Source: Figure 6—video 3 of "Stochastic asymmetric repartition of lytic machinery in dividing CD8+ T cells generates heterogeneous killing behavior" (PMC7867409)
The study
The authors use imaging flow cytometry, confocal microscopy, live imaging and modelling to ask how killer T cells share out their lytic components between daughter cells at division.

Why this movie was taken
It is one of several live recordings following vesicles through a division in 3D over time. Human CD8+ T cells, stimulated for 72 h and sorted in G2/M, were loaded with Hoechst (blue, DNA) and LysoTracker Red (red, acidic late endosomal/lysosomal vesicles, of which lytic granules are an important fraction). Cells sat in 100 µm microwells at 37°C. Single panel: an Imaris 3D reconstruction from time-lapse confocal z-stacks, with a grey background image showing cell outlines. No drug treatment or genetic change is described. Printed clock, read as h:mm:ss, runs from 0:00:00 to 1:56:50; the frame interval is not stated. Scale bar 3 µm.

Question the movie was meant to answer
Where are the red vesicles before, during and after division, and how is the red signal shared between the two daughter cells?

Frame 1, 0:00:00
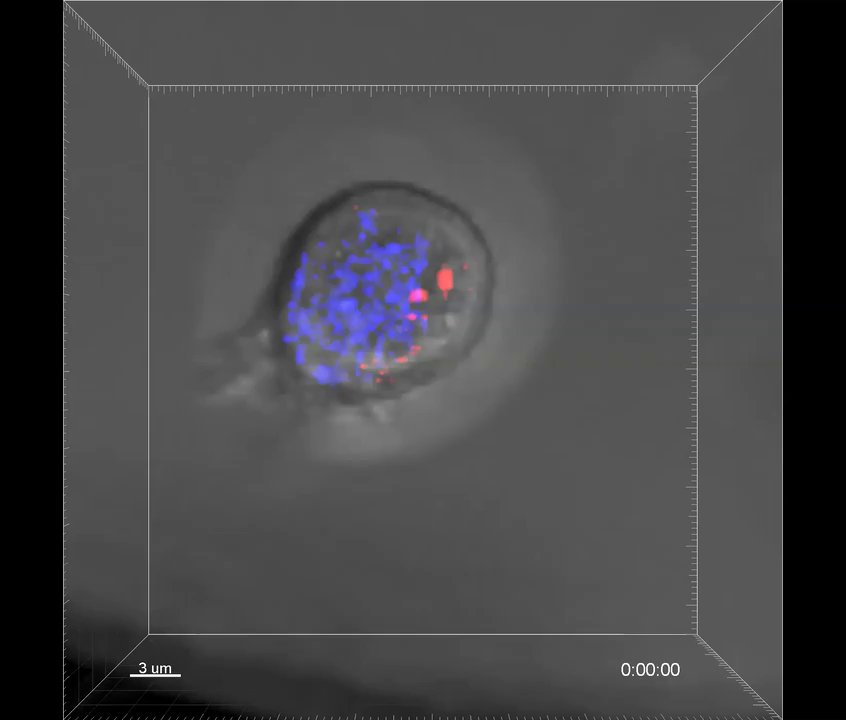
This human CD8+ T cell is about to divide, and it carries the killing machinery that its daughters will inherit. Cytotoxic T cells store perforin and granzymes in lytic granules, acidic lysosome-related organelles that motors carry along microtubules, and in interphase these usually gather near the centrosome. At mitosis that array is rebuilt into a spindle, so the vesicles may lose their usual anchor. Unlike chromosomes, they have no known one-to-each-daughter mechanism. The movie asks whether the daughters get equal or unequal shares. LysoTracker reports acidic compartments generally, so it includes lytic granules but is not specific to them.

The cell is still undivided and most likely in G2 or just entering mitosis. Hoechst fills a broad nuclear territory occupying much of one side of the cell, with no metaphase plate or separated chromosome sets. Its patchiness could be early condensation, but weak signal and thresholding in the reconstruction could look the same. The acidic vesicles are already unevenly placed: two large bodies or clusters lie beside the nucleus on its cytoplasm-rich side, and smaller ones trail around its lower edge. That fits pericentrosomal clustering, though the centrosome is unlabelled. The cell body is fairly round, about 12 µm across, but a ruffled protrusion on the nuclear side, possibly a uropod, suggests that mitotic rounding is incomplete.

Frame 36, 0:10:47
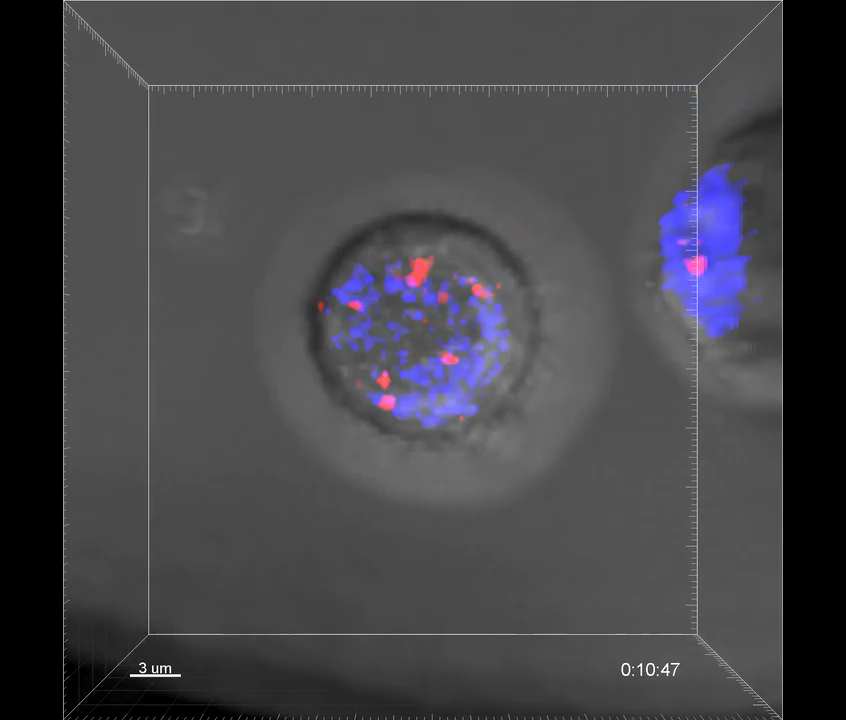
The cell is rounding up for mitosis, and its acidic vesicles no longer share one gathering point. The ruffled protrusion shifts to another side within two minutes, next to the main vesicle cluster, then largely shrinks away as the outline becomes nearly circular. In other cells, Cdk1-driven cortical tension and loss of adhesion produce this rounding. The shift argues against a fixed uropod, unless the whole cell turned.

LysoTracker bodies now lie at several sites around and over the DNA. At about seven minutes, two main clusters sat on opposite sides of it, perhaps following separating centrosomes, but that arrangement did not last. Cell rotation and vesicle movement both contribute, so single vesicles cannot be followed. Hoechst has thinned centrally and lies mostly in an uneven rim, which could be prophase or a prometaphase chromosome ring seen end-on, though weak signal leaves this open. No metaphase plate is evident. The strongly Hoechst-stained cell drifting in alongside is a neighbour, not a daughter.

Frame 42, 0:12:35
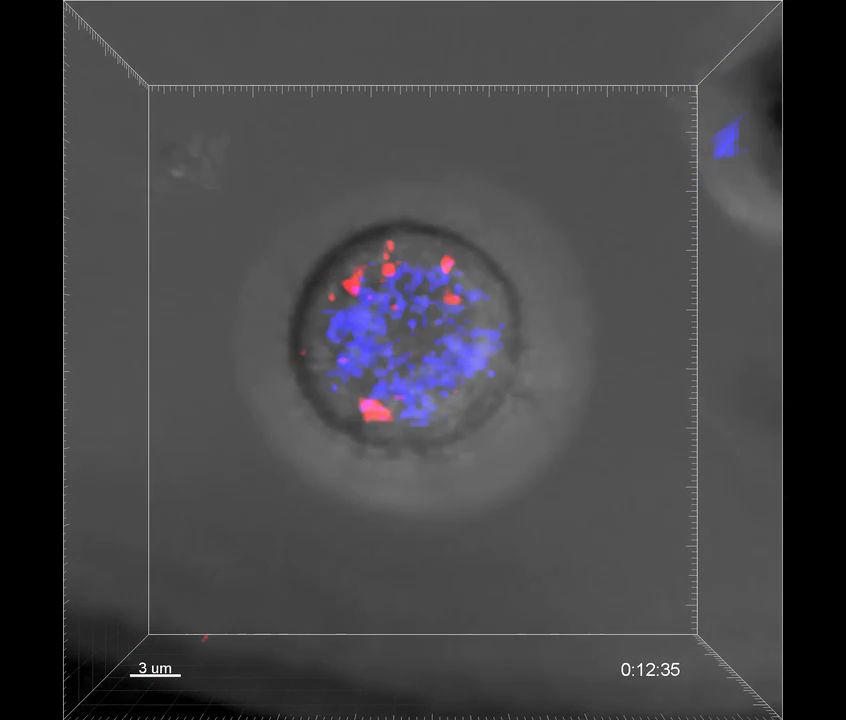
The cell is still preparing to divide, with its acidic vesicles held in the thin shell of cytoplasm between DNA and cortex. Hoechst remains patchy and thin at its centre, so the rim-like pattern has now persisted across two time points. It spans roughly 10 µm, about three quarters of the cell's width. A prophase nucleus with chromatin condensing near its envelope would look like this, but so would a prometaphase rosette, in which human chromosomes arrange themselves around the forming spindle (PMC5832872), seen end-on. Envelope breakdown is unmarked and weak signal could mimic either, so the phase stays open.

Most LysoTracker bodies now lie around the DNA: several small ones on one side and a single large one opposite. The large body sits where two smaller ones lay before, so they may have clustered or fused, or simply overlap in this view. Two poles of unequal load are possible, but with no spindle axis visible this cannot predict the daughters' shares. The outline stays round with only faint ruffles, suggesting rounding is holding. The neighbour has largely drifted away.

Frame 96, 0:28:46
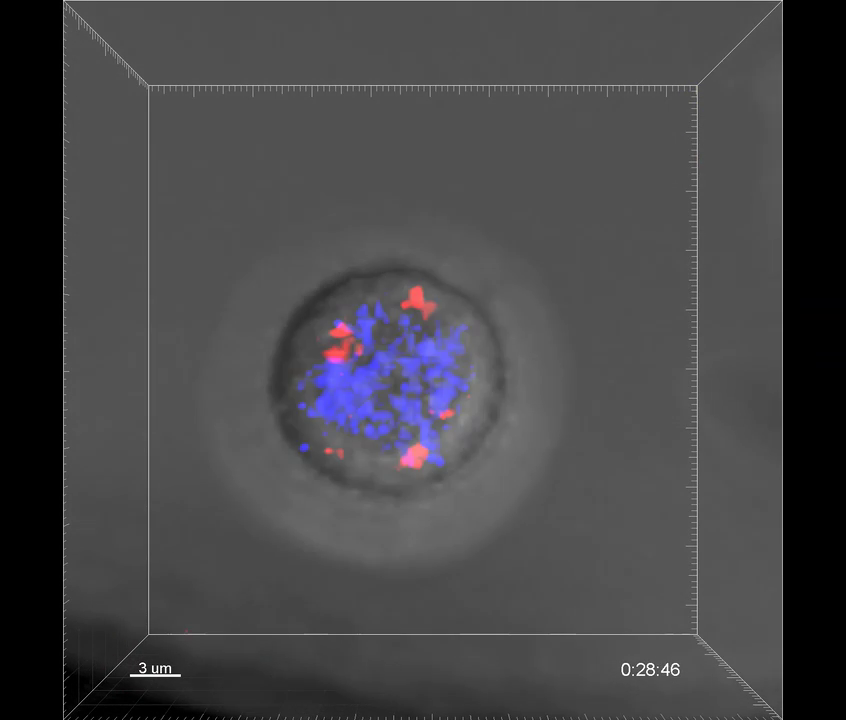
The chromosomes are probably already on a mitotic spindle, with the acidic vesicles lying on either side of them. Hoechst keeps a length of about 10–11 µm, but its width varies from about 9 µm down to 7 µm at 25:10, when it crosses the cell as a band. A flattened chromosome mass rolling with the cell would do this, whereas a round nucleus keeps its width whichever way it turns. This fits prometaphase, although an irregular prophase nucleus is not excluded. The former central gap is mostly covered now, as it would be when a ring is seen tilted.

From about 18 minutes most LysoTracker signal sits in two groups on one side and a usually smaller one opposite, with small bodies scattered between. When the DNA is band-like, hardly any signal overlies it: the groups flank its broad faces, where spindle poles would be. Three groups need not match two centrosomes one to one, since two can share a pole. The main groups sometimes shift around the DNA in the same direction, as in the last few minutes, which fits rolling of the whole cell. The split across the band is somewhat uneven, about 40 to 60 in visible area, but groups may still change sides.

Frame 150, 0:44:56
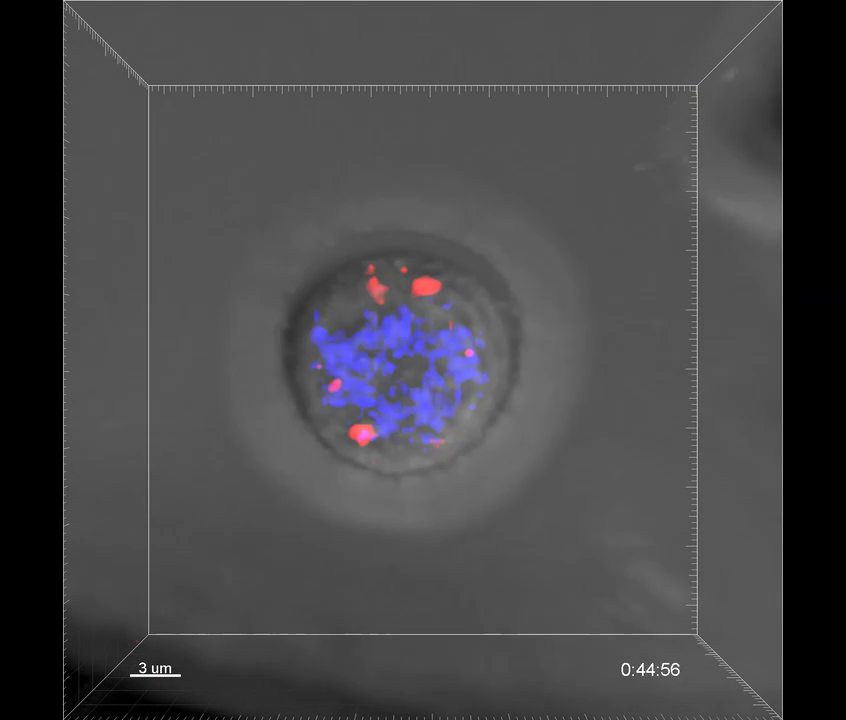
The cell holds its chromosomes in a disc and rolls, and its acidic vesicles sit on both faces of that disc. Hoechst keeps a length of about 11 µm but alternates between a band about 7 µm wide (32:21) and a nearly round ring with an empty centre (37:45 and 43:08). That is one flattened, ring-like chromosome arrangement seen tilted and then face-on, so the cell is in prometaphase or metaphase. In other human cells, chromosomes first form a rosette and then an equatorial ring around the spindle before they become bi-oriented (PMC5832872). Nucleoli or poor staining at depth could thin the centre of a nucleus, but would not make its width swing by a third.

The vesicles obey the same geometry. When the DNA is a band, two groups lie close together on one side and one opposite, with only about 14% of the LysoTracker signal over the DNA; when it is a ring, about 80% overlies it. They therefore occupy the cytoplasm toward the two future poles rather than a shell around a nucleus, and the division axis runs roughly from the paired groups to the single one. The opposite cluster travels about 45° around the DNA in 16 minutes, partly with this rolling. The two sides look roughly equal to moderately unequal in load, and centrosomes are unlabelled.

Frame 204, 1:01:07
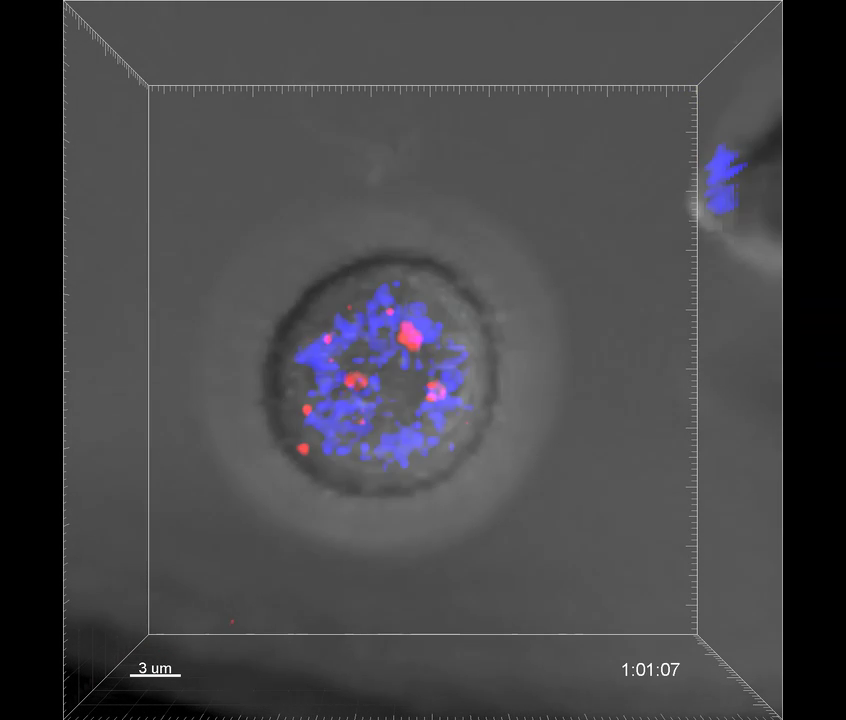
The cell remains in prometaphase or metaphase and has rolled, so that its chromosome disc now faces the viewer. At 46:44 Hoechst is still a band about 11 by 7.5 µm with vesicle groups on both sides. By 50:20 it is a ring almost as wide as it is long, with a thin centre, and the ring stays broadly face-on, apart from some tilt near 59 minutes. The whole cell moves about 3.5 µm during the turn.

The same turn explains the vesicles. Only about 13% of the LysoTracker signal overlies the DNA at 46:44, against more than 90% at 50:20, and most stays there. The clusters have not entered the chromosome mass: they lie above and below the disc, and the view now runs close to the spindle axis. From this angle the two polar groups overlap, so their relative loads cannot be read.

The LysoTracker bodies still seem to regroup: two dominant clusters near 52 minutes become three or four by 56, and three now stand out among smaller bodies. Clusters may be splitting and joining, or overlapping differently. No chromosome separation has begun after about half an hour in this arrangement. The spindle checkpoint may be waiting for attachments, or illumination may slow the cell, but nothing here reports either.

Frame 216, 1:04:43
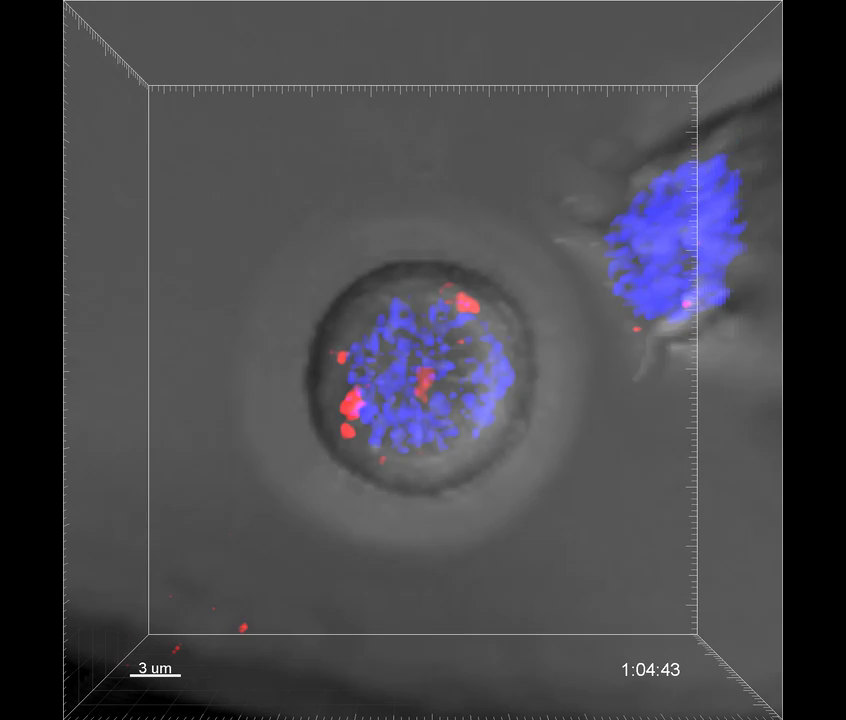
The cell has not visibly divided, but its chromosome disc is changing and two of its main acidic clusters have returned to the edge of the DNA. At 1:02:55 Hoechst is still a face-on ring with an almost empty centre, and nearly all LysoTracker signal overlies it. Under two minutes later, two groups sit in the surrounding cytoplasm, roughly 135° apart, while a dimmer one remains over the centre, perhaps on the far side of the chromosomes. The cell shifts about 2 µm over the interval, so a partial roll that tilts the spindle axis probably explains much of this.

Hoechst now fills the former gap with small clumps, while the whole mass still spans about 10 µm. A tilted metaphase plate would look like this. So would two chromatid sets starting to part along a line close to the viewing axis, one overlying the other, so early anaphase is possible. The outline stays round, with no elongation or furrow to support that.

The neighbour that moves in is a useful comparison: its Hoechst signal is denser and more continuous, and its ruffled, irregular outline suggests a motile interphase cell. The dividing cell stays smooth and round beside it.

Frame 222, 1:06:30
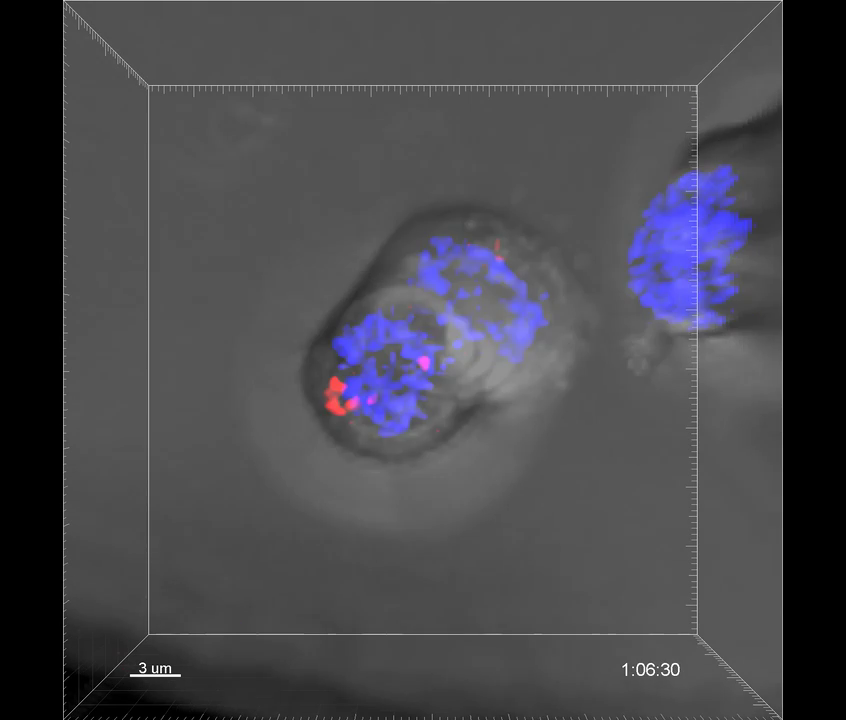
The cell is now dividing in two, and its acidic vesicles appear to be going mostly to one daughter. Two Hoechst masses occupy two joined lobes with a notch between them, fitting anaphase–telophase with a cleavage furrow closing. Each lobe is about 10 µm across, against 13 µm for the parent, as expected if the volume is roughly halved.

The chromosomes had waited as a ring-like disc, still intact at 1:02:55, so separation and furrowing take less than four minutes. Each set keeps that form, an open ring seen obliquely, and the centres of the two sets already appear more than 7 µm apart. The spindle axis has probably tilted into view since the ring was face-on.

About 95% of the visible LysoTracker area lies in the nearer daughter, largely beside its DNA on the side away from the furrow, as expected for vesicles already placed toward that pole before separation. The other daughter shows only a small streak. This split is provisional: signal earlier lay on both faces of the chromosome disc, that daughter is probably deeper, and one large earlier cluster has no clear counterpart, so some vesicles may be hidden or undetected.

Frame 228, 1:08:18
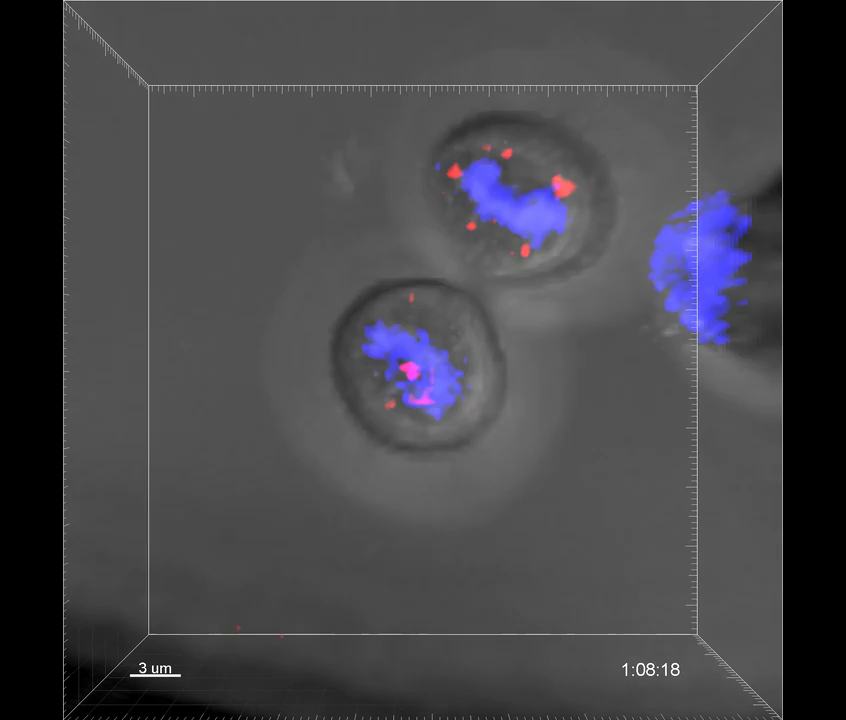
The cell has almost finished splitting, and both daughters have received acidic vesicles. Two round bodies, each about 10–11 µm across, now lie side by side with clear outlines. No bridge is visible, although in other cells a thin midbody link usually persists well after furrowing. Each daughter holds a compact Hoechst bar roughly perpendicular to the line joining the two cells, as expected for telophase chromosome sets seen edge-on. The patchy, ring-like masses of two minutes ago were therefore probably the same sets seen more face-on, before the pair tilted into view.

My provisional reading that most vesicles went to one daughter now looks wrong. The formerly deeper daughter has about five distinct LysoTracker bodies, on both the furrow and polar sides of its DNA, while its sister has two larger bodies overlying its DNA and two small ones. The first daughter's vesicles were probably hidden or undetected, since such rapid transfer or synthesis is unlikely. It may hold somewhat more signal, but this view cannot measure total content. Its scattered vesicles also argue against tight capture at one spindle pole.

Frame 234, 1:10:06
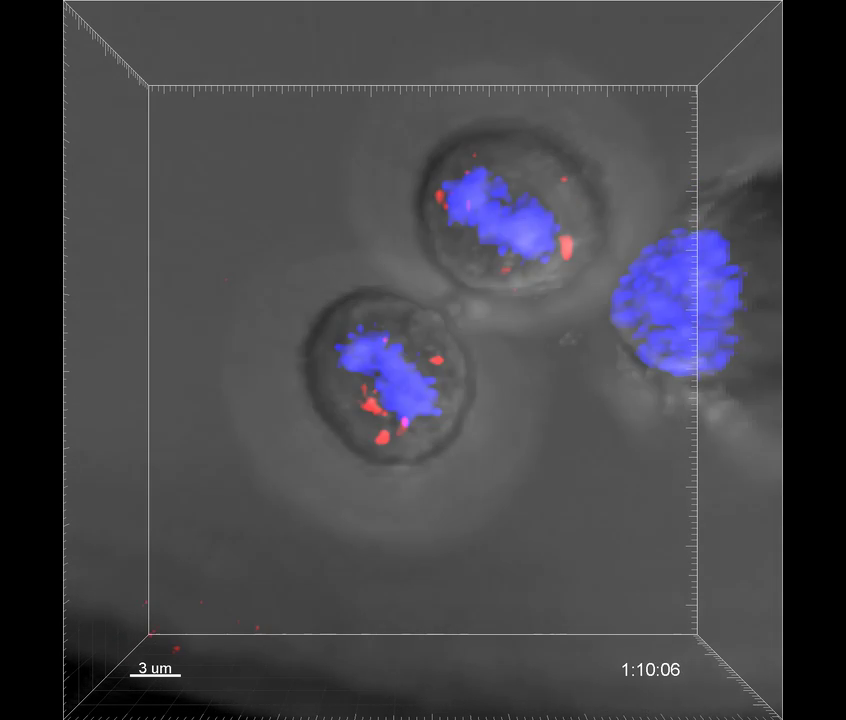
Both daughters are still in telophase: their chromosome sets remain compact bars about 7 µm long, parallel and facing each other, unlike the broad, rounded nucleus of the neighbouring cell. Neither nucleus has visibly begun to re-expand. The cells stay pressed close, their centres still about 12 µm apart. Small rounded structures now appear at the contact, probably membrane blebs near the closing furrow, though without a membrane or midbody marker abscission cannot be judged.

In the daughter whose LysoTracker bodies overlaid its DNA, most now lie in the cytoplasm on the side away from its sister, with one on the sister-facing side. A slight turn probably exposed them, although a pull toward the spindle pole could contribute. The sister keeps one large body at one end of its bar and small ones scattered around it. I suggested that this sister might hold more signal; the apparent balance now tips the other way. Such a rapid reversal more likely reflects viewing angle and detection than exchange, so the split remains unsettled.

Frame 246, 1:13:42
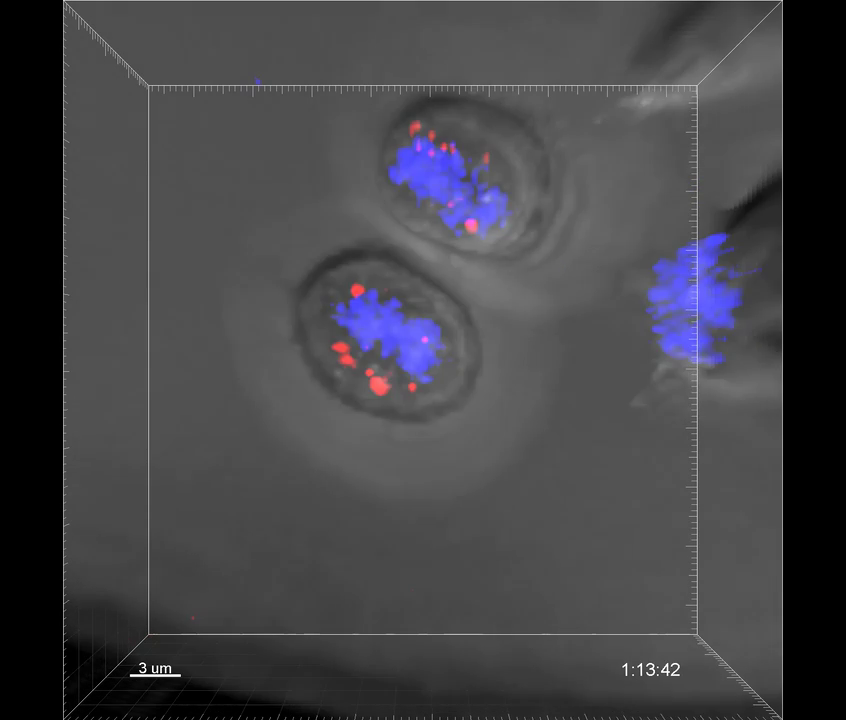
Both daughters are settling against each other as they finish telophase. A thin stalk links them at about 1:12, probably the midbody bridge. It is no longer visible by 1:13:42, but the pair has turned and now meets along a broader, flatter face, with centres about 10 µm apart instead of 12. The bridge could be hidden there, so this does not show abscission. Hoechst remains in elongated, lumpy bars in both daughters, with little sign of nuclei rounding up; small changes in width could come from tilt.

The daughter with more vesicles on its outer side keeps most of its larger LysoTracker bodies there at each time point, leaving its sister-facing cytoplasm nearly empty. That persistence strengthens the case for gathering near the old spindle pole, perhaps as an interphase microtubule array re-forms. In its sister, mostly small bodies shift from scattered around the DNA to largely its outer side, with one larger body overlying it. The apparent load has favoured the first daughter for over three minutes, so a moderate inequality is plausible, though unmeasured.

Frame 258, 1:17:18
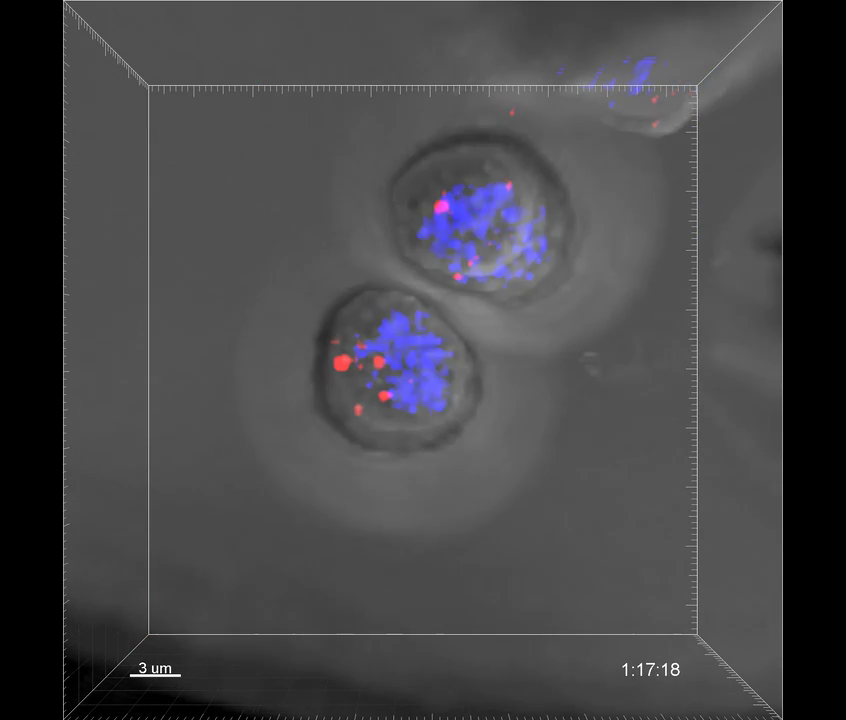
One daughter may be starting to rebuild an interphase nucleus. Hoechst stays bar-like in both at 1:15:30, about 4 µm wide. By 1:17:18 the DNA of the daughter with fewer visible vesicles is a broad, patchy mass of about 8 by 6 µm, while its sister's is only slightly wider than before, about 7 by 5 µm. Chromatin decondensing inside a re-forming nuclear envelope would produce this. However, a telophase disc turned face-on would look similar, and its width would approach the former bar length. The daughters' centres remain about 10 µm apart, so the pair has not obviously tilted as a unit; the broad-looking daughter would have had to roll separately.

The daughter with more vesicles keeps its LysoTracker bodies in the wider cytoplasm on one flank of its off-centre DNA, still entirely on the half away from its sister, as expected if a centrosome holds them there. In the sister, the outer-side grouping does not last: bodies appear on its sister-facing side, then one large and a few small ones ring the DNA. I would therefore infer polar gathering only in the first daughter. The apparent load still favours that daughter, at about two thirds of the visible area.

